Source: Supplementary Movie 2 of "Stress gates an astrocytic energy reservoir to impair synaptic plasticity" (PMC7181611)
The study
The authors use acute brain slices from mice to test how acute stress affects astrocytes, the movement of small molecules between them through gap junctions, and long-term potentiation of synapses.

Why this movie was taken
It is a dye-coupling experiment in the presence of carbenoxolone (100 µM), a non-selective gap-junction channel blocker. The text cites it with experiments in neocortical slices from naïve mice. Left panel: SR101 (red), a dye taken up by astrocytes and used to identify them before patching; dashed lines mark the patch pipette. Right panel: Alexa-488 (white), a small, gap-junction-permeable green dye loaded into one astrocyte through the pipette; this panel is blank in the first frame. Two-photon imaging; the methods give a single focal plane at 1 Hz for coupling experiments. No clock is printed and the playback speed is not stated. Scale bar 20 µm.

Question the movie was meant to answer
With carbenoxolone present, where does the Alexa-488 go over time after one astrocyte is patched?

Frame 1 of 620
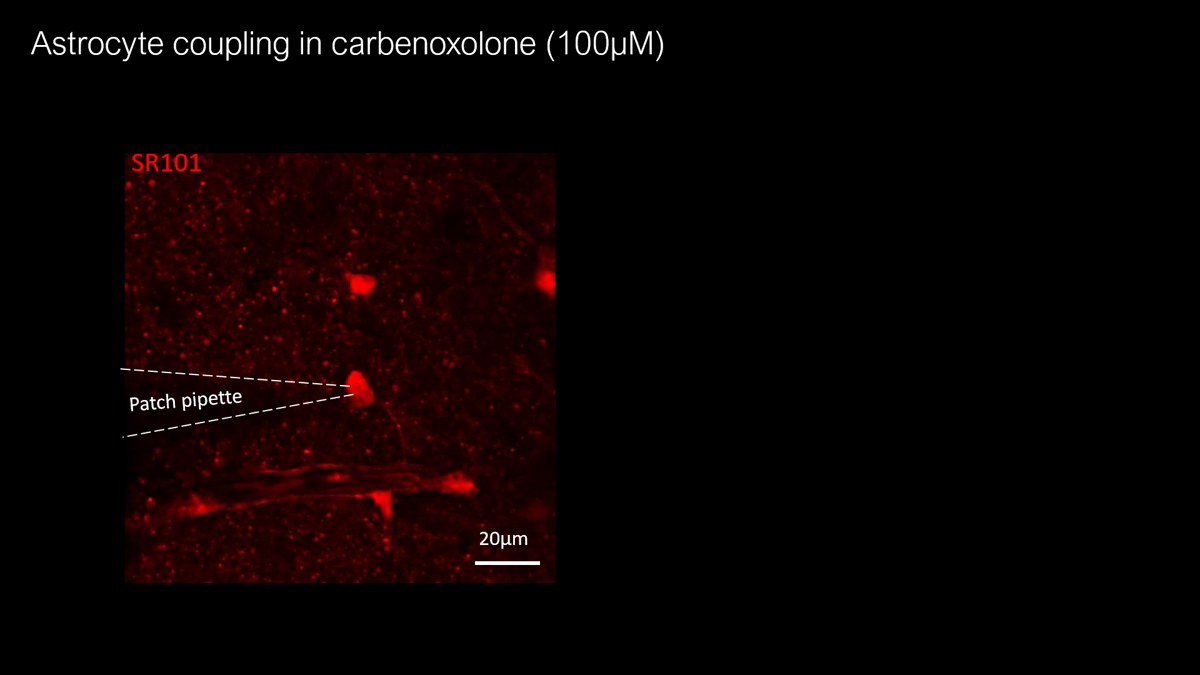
Neocortical astrocytes, picked out by their uptake of SR101, are the cells being tested here. The pipette meets one compact soma, which sends a thin process toward a long, strongly labelled structure about 30 µm away. That structure is probably a capillary or other small vessel wrapped in astrocytic endfeet, with SR101-positive cell bodies or endfoot swellings along it. Another astrocyte soma lies about 30 µm from the patched cell on the side away from the vessel, and one more sits at the field's edge. The fine puncta between them may be astrocyte processes cut by the focal plane, though SR101 debris is also possible.

In other work, cortical astrocytes are joined by gap junctions, mainly of connexin 43 and connexin 30, which let ions, metabolites and small dyes pass from cell to cell and help spread potassium and energy substrates. Alexa-488 entering one astrocyte should therefore reach its neighbours if those channels conduct. Carbenoxolone should close them and keep the dye in the patched cell's own soma, branches and endfeet, although it also affects other channels.

For now the neighbours are mapped but coupling is untested: the Alexa-488 panel is blank, so this frame shows neither loading nor block.

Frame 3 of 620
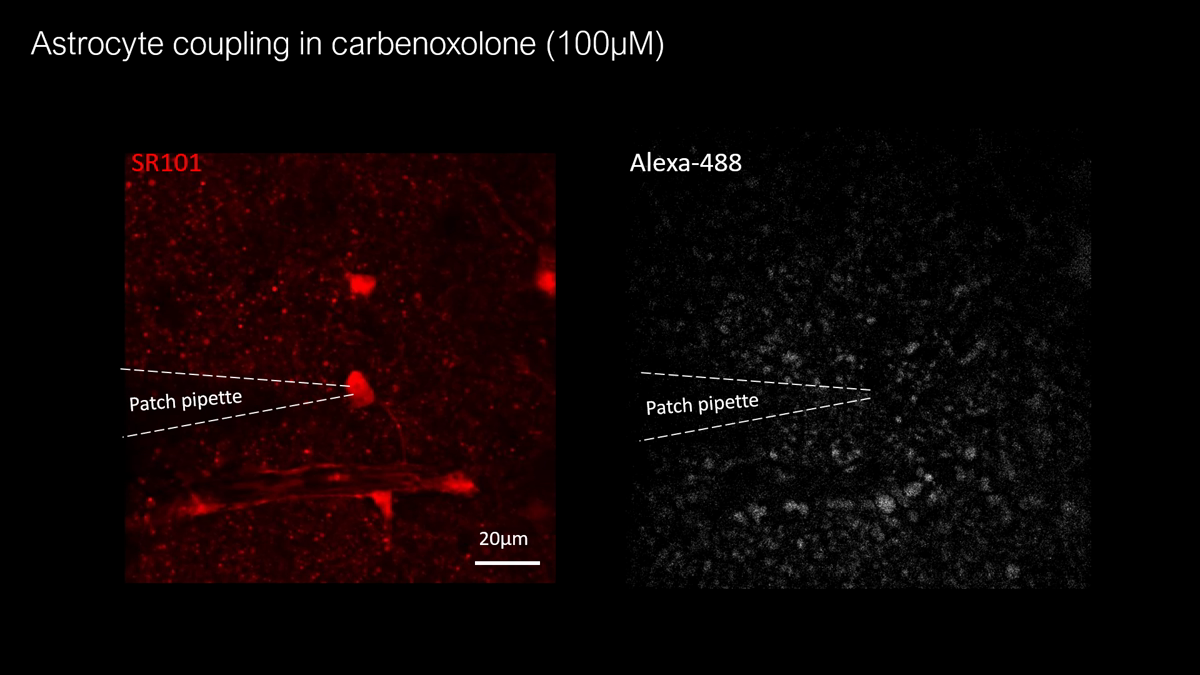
The patched astrocyte has not yet visibly filled with Alexa-488. The dye channel has come on, but the place just beyond the pipette tip, where SR101 marks its soma, is no brighter than its surroundings. Its neighbour on the side away from the vessel is also dark. The sudden appearance of signal across the whole field is therefore the start of the recording, not spread through an astrocyte network.

What shows is a faint scatter of puncta and small clusters, with some brighter ones near the presumed vessel. SR101 bleed-through is an unlikely main source, because the strongly labelled somata would then stand out. Tissue autofluorescence, or a little dye expelled by the pipette during approach and left in the neuropil, is more likely; one frame cannot separate these.

This is best read as a baseline, probably before or just at membrane rupture, when the dye has had little time to diffuse in. Carbenoxolone's effect is still untested: a dark neighbour means little until the patched cell itself fills.

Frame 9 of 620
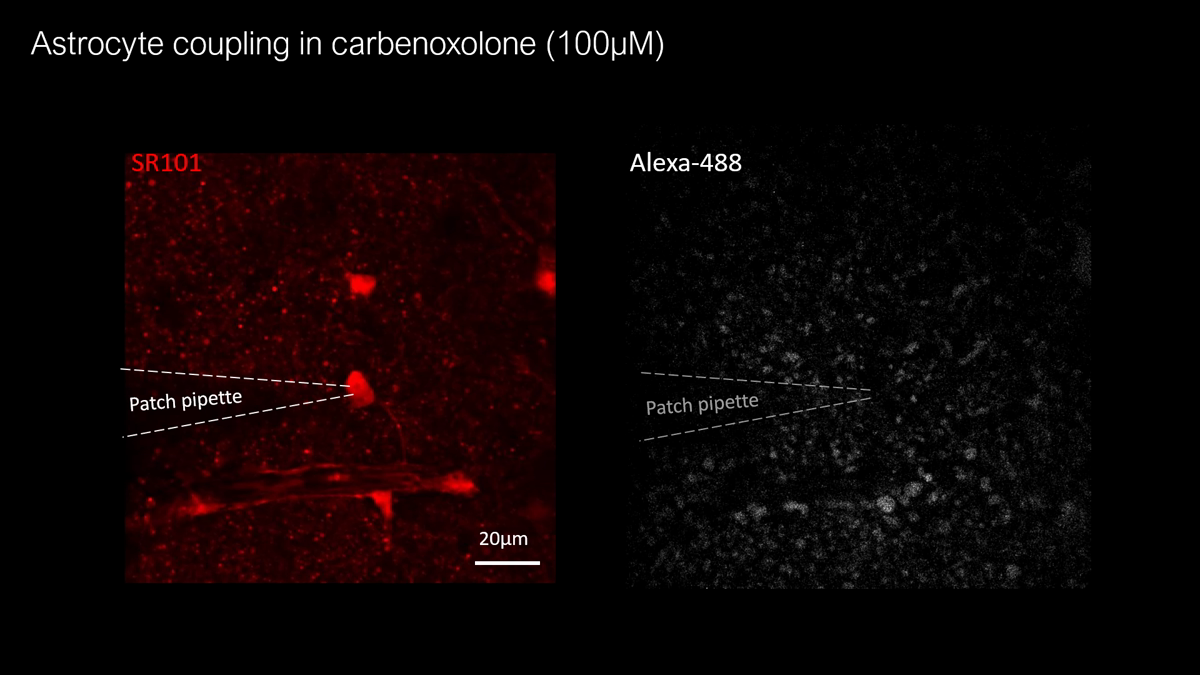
The patched astrocyte still has not visibly taken up Alexa-488: the site of its soma just beyond the pipette tip stays as dark as the surrounding neuropil, and no process or neighbouring soma has emerged. The system is still at baseline, so carbenoxolone's effect on the junctions remains untested.

The faint clusters keep their positions and roughly their brightness, including the rounded bodies, about 5 µm across, lying along the presumed vessel. That makes them fixed structures rather than detector noise, and it weakens the idea of free dye left in the extracellular space, which should disperse, although this interval may be only seconds. Autofluorescent material such as lipofuscin, perhaps in perivascular cells, is the likelier source, though dye already trapped in debris or cells could look the same. The SR101 view looks identical throughout and is probably a still reference, so it maps where the astrocytes are without reporting on their state.

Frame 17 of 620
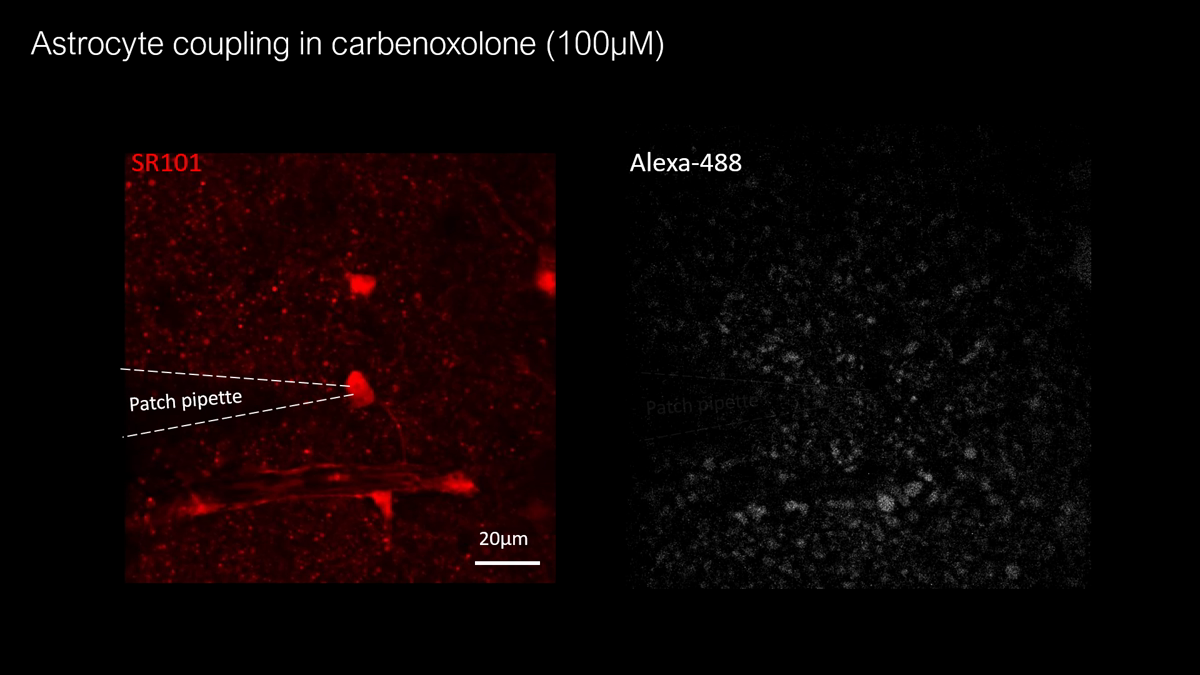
The patched astrocyte has still taken up no detectable Alexa-488. With the drawn pipette outline now faded away, the site of its soma beyond the tip is no brighter than the surrounding neuropil, and its neighbour on the side away from the vessel also remains dark. The cell has not visibly loaded, so carbenoxolone's action on its junctions is still untested.

The pipette shaft is dark too, and no plume surrounds the tip. Dye in the pipette should glow if it lies in the focal plane, so the dye may not yet have reached the tip, or the shaft may be out of plane.

The background clusters persist in place, including a loose ring of granules roughly 10 µm across between the tip and the vessel. This could be lipofuscin around the nucleus of an SR101-negative cell, perhaps a neuron, which would fit autofluorescence, though the ring could also be chance.

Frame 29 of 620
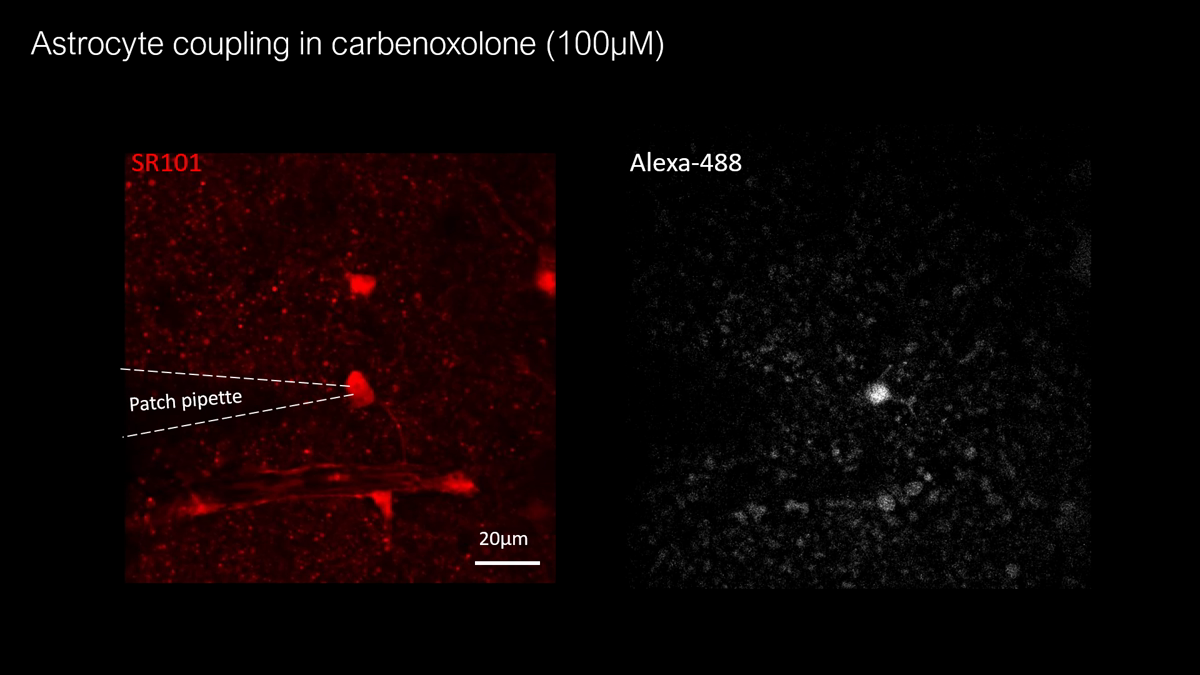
The patched astrocyte is now loading with Alexa-488, so the membrane under the pipette has probably just ruptured and joined cytoplasm to pipette solution. Its soma goes from undetectable at frame 21 to clearly labelled at frame 23, then keeps brightening. Thin processes follow: one runs away from the vessel, while another leaves the side opposite the pipette and forks, with one branch bending toward the vessel. They reach roughly 10–15 µm. Soma before branches is what diffusion from the pipette should produce, and the compact filling without a surrounding cloud argues against a large leak.

The filled soma lies within a few micrometres of the SR101-labelled soma under the pipette tip, so the dye has entered the intended cell. The scattered background does not brighten with loading; it keeps dimming across the field as it did beforehand, which supports autofluorescence that is bleaching.

The neighbouring astrocyte remains dark. That is compatible with carbenoxolone closing the junctions, but finer branches are still unfilled, so dye may not have reached those contacts yet.

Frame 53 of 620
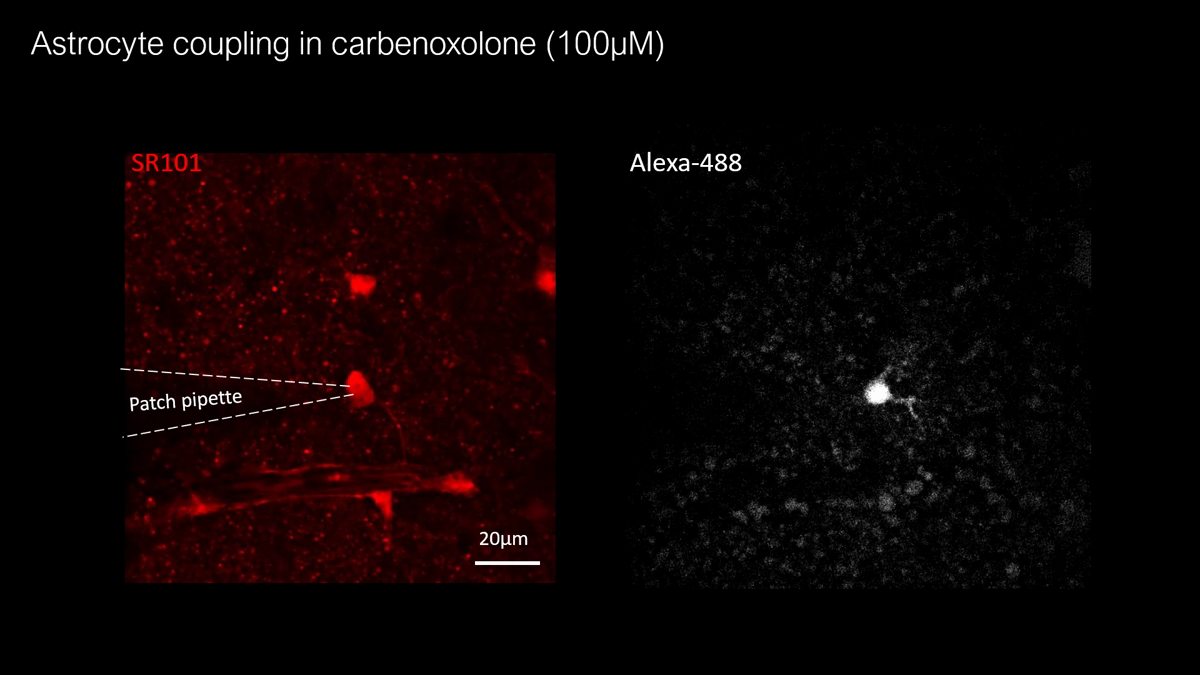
The patched astrocyte keeps loading, and Alexa-488 is now moving from its soma into its finer branches. The soma brightens quickly at first, then looks uniformly white; the display is probably saturated there, so the branches now report loading better. The forked process becomes more continuous, and its vessel-ward branch may be the one SR101 traced toward the endfeet, but the filled part stops well short of the vessel. A faint haze also builds around the process pointing away from the vessel. It is probably unresolved branchlets, the spongy fine arbor where astrocytes make most of their junctions. Leaked dye should centre on the pipette tip, whereas this haze is lopsided, though out-of-focus branches could contribute.

The neighbouring astrocyte remains dark, and no new soma appears. This is what blocked junctions would give, but the arbor is still filling, so slow transfer is not excluded. The perivascular bodies dim slightly, perhaps by bleaching, which argues against their receiving dye.

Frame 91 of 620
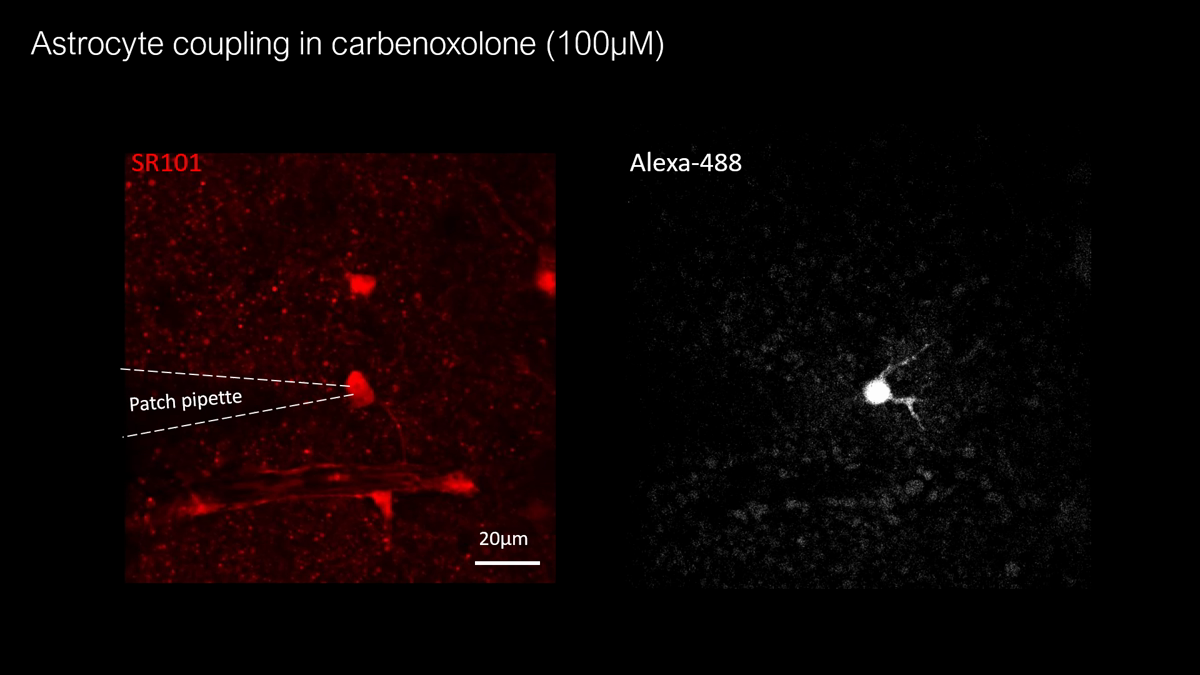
The patched astrocyte is still filling outward, with Alexa-488 building up in branches that already exist. The process pointing away from the vessel was a broken trace and soon becomes continuous to about 20 µm. After that it mostly brightens rather than lengthens, as expected when dye supply from the soma raises the concentration along a fixed tube. Its beaded look may be swellings, or a thin process weaving through the focal plane. The vessel-ward branch also fills further but still ends roughly 10–12 µm short of the vessel, so no endfoot is labelled. Faint haze persists between and around the branches, consistent with fine arbor.

The neighbouring astrocyte remains dark even though the main branches are now clearly loaded. That modestly strengthens the case for junctional block, but the filled process is not aimed at that soma, and dye just below detection would be missed. The perivascular bodies dim further while the cell brightens, so they are not accumulating its dye; the scattered background dims too, as general bleaching would produce.

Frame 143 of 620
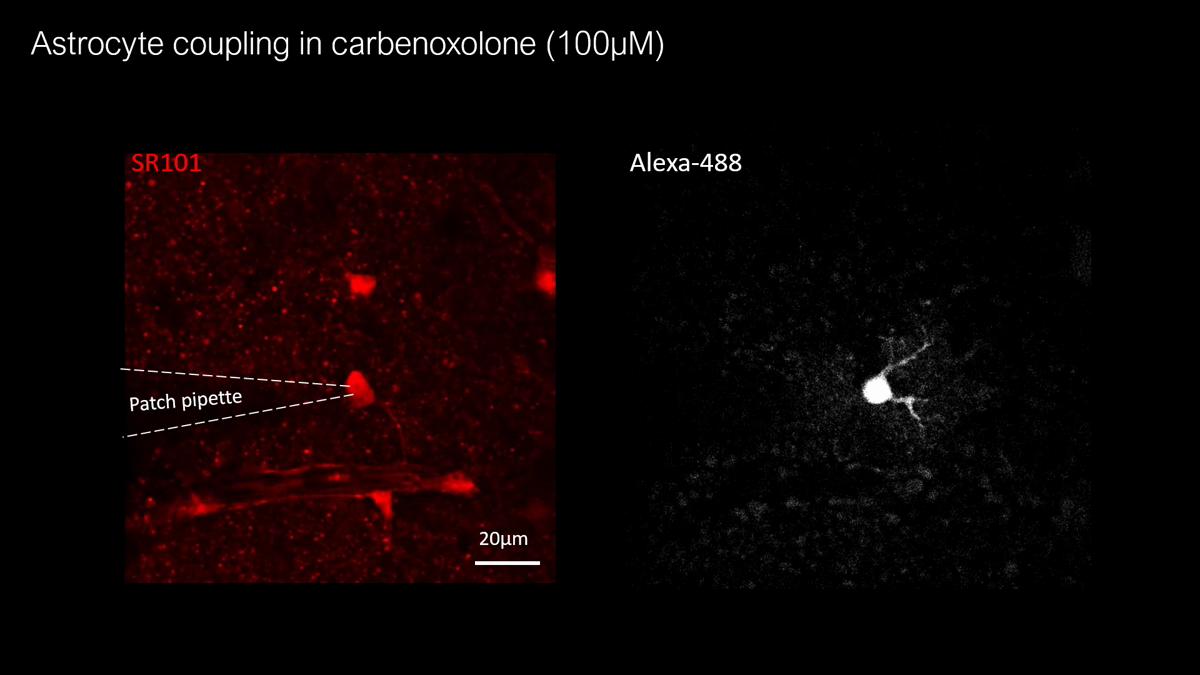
The patched astrocyte's Alexa-488 has moved beyond its main trunks into finer branches. The process pointing away from the vessel gains a thin side branch that divides, and its tip forks, while the trunk itself brightens at an almost unchanged length. The dye is probably revealing existing anatomy as thin, high-resistance branches slowly equilibrate with the soma.

Fine haze now surrounds much of the soma, including the pipette side, to roughly 20–25 µm. That fits the spongy arbor of a single cortical astrocyte, but because it is less lopsided than before, my earlier argument against leaked dye is weaker. A faint thread also emerges at the vessel edge, near where SR101 traced the cell's process. It may be an endfoot starting to fill, although no continuous link is visible.

The neighbouring soma stays dark. With fine branches loading, this better supports carbenoxolone confining the dye, but transfer below detection remains possible, and this movie alone has no drug-free comparison.

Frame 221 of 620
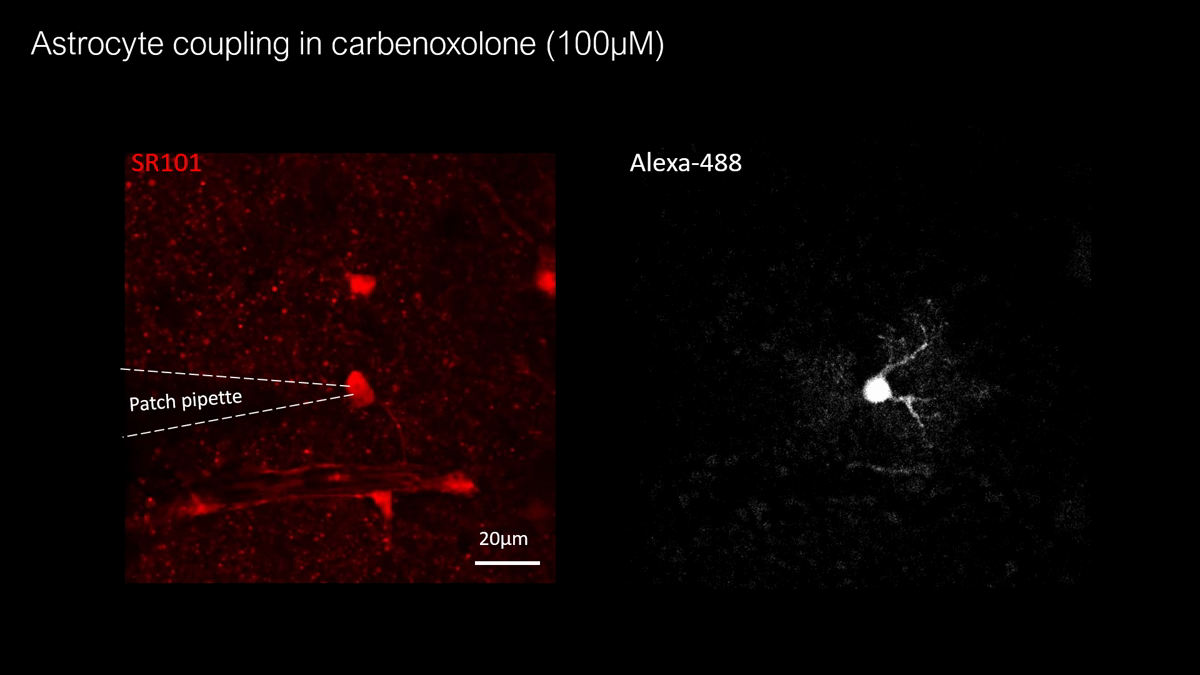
The patched astrocyte has now filled what is very probably its perivascular endfoot. The faint thread noted earlier strengthens steadily into a line about 25 µm long along the near edge of the vessel, where SR101 showed the cell's thin process arriving. The link from the vessel-ward branch is still incomplete, probably because it leaves the focal plane, so a neighbour's endfoot receiving dye is not strictly excluded. The outward process also fills its terminal twigs, to about 30 µm from the soma.

The haze stays within roughly the same territory, and on the pipette side it is separated from the soma by a darker gap. Leaked dye should be densest at the tip, so fine arbor is again the better reading.

In other work, endfeet are rich in connexins and couple along vessels. Here the SR101-positive bodies on the vessel, one about 10 µm past the endfoot's end, gain no dye, and the opposite neighbour stays dark. That makes slow filling a weaker excuse and junctional block more convincing.

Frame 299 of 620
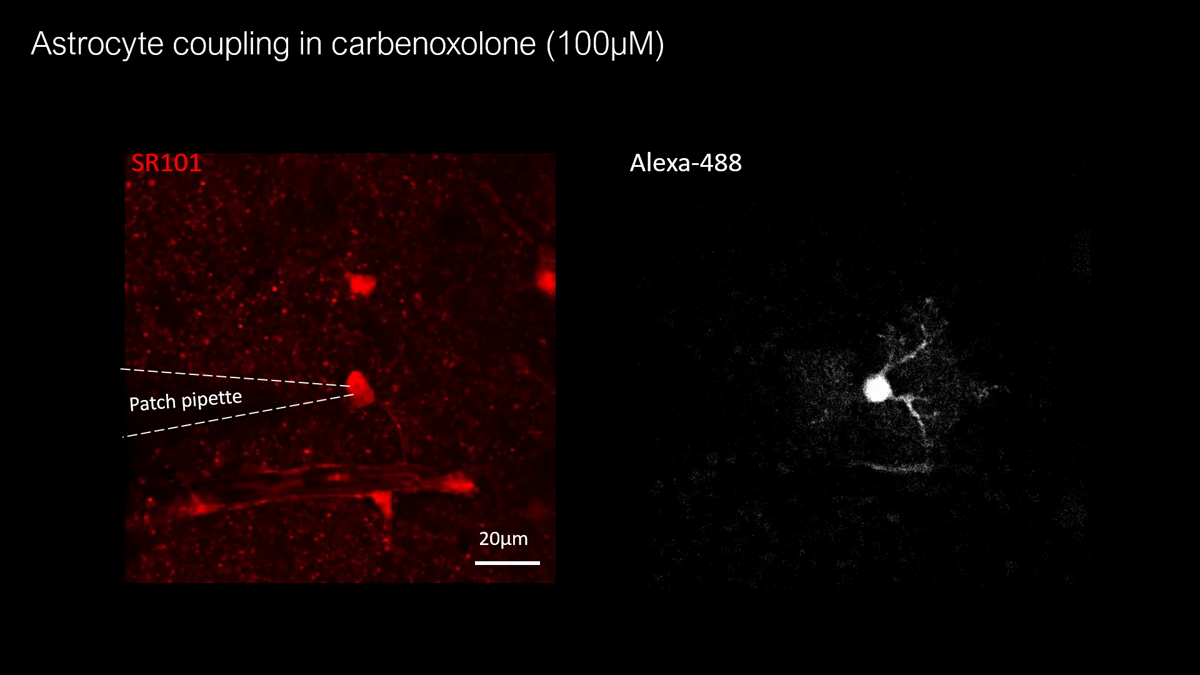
The patched astrocyte has nearly traced a path to its endfoot. Alexa-488 brightens the vessel-ward branch along the route SR101 traced, until its clear part ends about 4–5 µm from the perivascular line. That last stretch stays as faint as before, so it is probably still out of the focal plane. The endfoot brightens, most of all near the expected junction, without clearly lengthening. The close alignment makes it likely that the line is this cell's own endfoot rather than a coupled neighbour's, although the link itself is not yet seen. The outward trunk dims slightly meanwhile, so a small focal shift may contribute.

The fine arbor stays within a stable domain with a fairly abrupt edge on the pipette side, as expected of an astrocyte territory and unlike a spreading leak. A twiggy patch about 35 µm from the soma, opposite the pipette, becomes clearer. It is probably the cell's own distal arbor, though a little dye in a neighbour's processes cannot be excluded.

The mapped neighbour and the vessel's SR101-positive bodies remain dark. With the probable endfoot loaded, this strengthens the case for junctional block by carbenoxolone.

